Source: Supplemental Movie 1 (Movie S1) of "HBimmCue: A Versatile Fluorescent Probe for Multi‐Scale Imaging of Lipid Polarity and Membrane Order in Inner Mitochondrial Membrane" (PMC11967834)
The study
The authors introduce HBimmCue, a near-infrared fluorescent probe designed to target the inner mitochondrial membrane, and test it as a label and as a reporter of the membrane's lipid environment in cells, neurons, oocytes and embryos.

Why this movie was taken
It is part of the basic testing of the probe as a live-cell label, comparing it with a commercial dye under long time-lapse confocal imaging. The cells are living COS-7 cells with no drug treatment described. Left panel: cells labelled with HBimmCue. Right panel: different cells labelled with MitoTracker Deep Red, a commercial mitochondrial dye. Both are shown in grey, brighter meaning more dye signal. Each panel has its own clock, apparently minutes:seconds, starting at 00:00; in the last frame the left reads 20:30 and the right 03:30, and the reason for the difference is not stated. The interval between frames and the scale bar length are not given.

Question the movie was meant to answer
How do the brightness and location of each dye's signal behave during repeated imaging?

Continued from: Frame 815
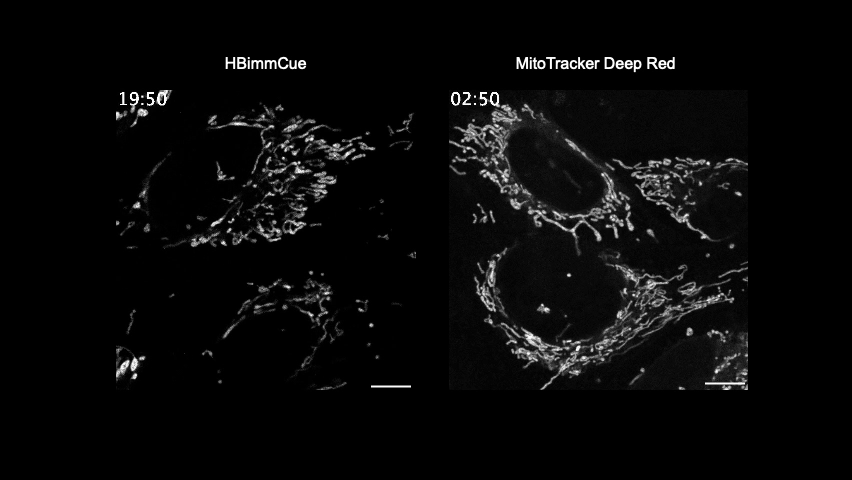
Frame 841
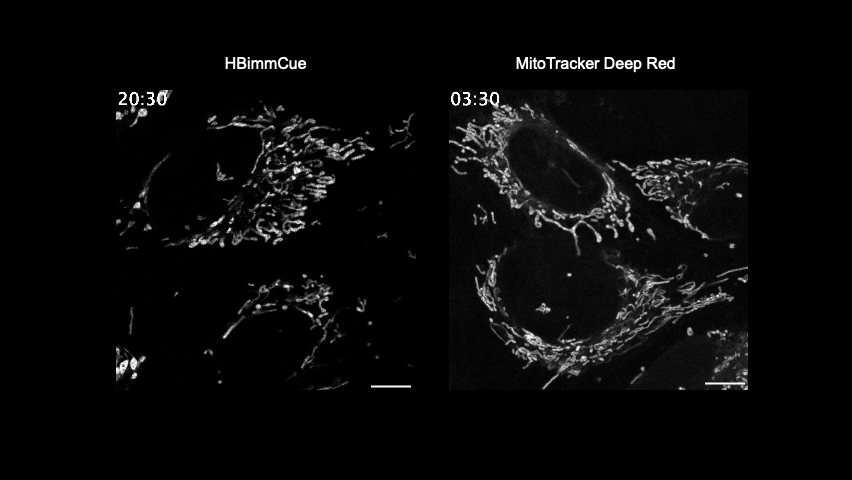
The HBimmCue-labelled mitochondria end the recording still bright, mostly tubular and still moving. The left nuclear-edge thread and the lower cell's tubules brighten only partly by 20:30, so focus still looks likelier than bleaching for much of the last minute's dimming, but some bleaching in the lower cell cannot be excluded. The angular curl over the nucleus persists, as does the ring with its crossing strand in the lower perinuclear cluster. In the outer part of the main network, a wedge-shaped bright mitochondrion draws into a compact body, perhaps a tubule turning end-on, overlap or local swelling. In the two bright cells at the left corners, mitochondria are now bulbs and spindles with thin threads attached, which suggests that swelling can occur while HBimmCue stays in place.

After more than twenty minutes, HBimmCue has shown no clear cytosolic or nuclear haze, though weak haze would be lost in its black background, whereas MitoTracker spread elsewhere within seventeen. HBimmCue is probably held by the inner membrane's lipids. In the authors' companion movie it stays in mitochondria under the uncoupler FCCP while the voltage dye TMRM fades, so retained dye is not evidence of voltage or healthy respiration. Light doses are not stated. The MitoTracker cells are still replaying early frames, not recovering.

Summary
COS-7 mitochondria are tubules that motors carry along microtubules and that fission and fusion remodel. From other work, the inner-membrane voltage draws in MitoTracker Deep Red, while HBimmCue is designed to lodge in the inner membrane itself. At 00:00 both dyes marked mainly sharp tubules around largely dark nuclei.

HBimmCue-labelled tubules bent, looped and shifted until 20:30. Signal dipped and recovered repeatedly, mostly through focus changes. A tubule tip at the left nuclear edge separated after 03:40 and stayed apart for minutes, a good candidate for fission; fusion was not confirmed.

MitoTracker behaved differently. Haze over the upper nucleus rose from about 03:00, while the lower cell's mitochondria dimmed and broke into short pieces by 05:30 to 07:30. A nucleolus-like spot and a fine mesh, probably endoplasmic reticulum, were visible by 09:50. Upper-cell haze rose fastest around 12:00 and levelled off by 14:00; lower-cell haze climbed from 14:20 to 16:50. Light-driven damage with partial depolarization and dye release probably explains this. Bleaching is not the main cause, because the signal summed over the field ended nearly a third above its start. After 16:50 the MitoTracker recording restarts, so its sharp tubules at "03:30" are not recovery.

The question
The movie answers this clearly for MitoTracker's location, less fully for HBimmCue and for why they differ. HBimmCue showed no clear cytosolic or nuclear haze, but its panel is cut to black outside mitochondria, so weak haze would be hidden. Its bright tubules in the upper cell returned to their starting level at 14:40 and 18:50; the lower cell reached only about 80% of its start at 18:50 and about 60% at 20:30. MitoTracker lost mitochondrial signal and spread into nucleus and cytoplasm (compare 00:00, 07:30, 13:20, 16:50) while the cell-free background stayed constant, so display rescaling is not the cause. A fair comparison ends at 16:50.

Light doses, dye concentrations and membrane voltage are not given, and only a few different cells are shown. In the authors' companion movie, 5 µM FCCP drains the voltage dye TMRM while HBimmCue stays in mitochondria. Retained HBimmCue therefore does not show intact voltage, and this movie cannot separate stronger retention from lower phototoxicity.

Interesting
First, the MitoTracker-labelled neighbours failed in different ways: the lower cell lost mitochondrial signal and tubule length first, yet the upper cell filled with haze minutes earlier and doubled its summed signal. Released dye may brighten as self-quenching is relieved, as known for related cationic dyes (PMC12700901). The order is clear, the cause a guess. Measure dye lifetime and a spectrally separate voltage dye together, with initial dye per cell.

Second, escaping MitoTracker seemed to mark particular sites: nuclear spots and a lace-like mesh (09:50, 13:20, 16:50). Freed cationic dye may bind nucleoli and endoplasmic reticulum. I am moderately confident; a reticular background is also reported for MitoTracker Red in illuminated COS-7 cells (PMC8161535). Test with fibrillarin and Sec61β markers, and see whether FCCP reproduces the pattern without strong light.

Third, in the two bright HBimmCue-labelled cells at the left corners, tangled networks became plump bodies by about 12:00 and bulbs or spindles with thin threads by 20:30, although the main cells stay mostly tubular. Swelling that retained dye conceals is plausible, with moderate confidence, since focus also changed there. Take z-stacks with a matrix fluorescent protein, compare unilluminated controls, and measure voltage and respiration.

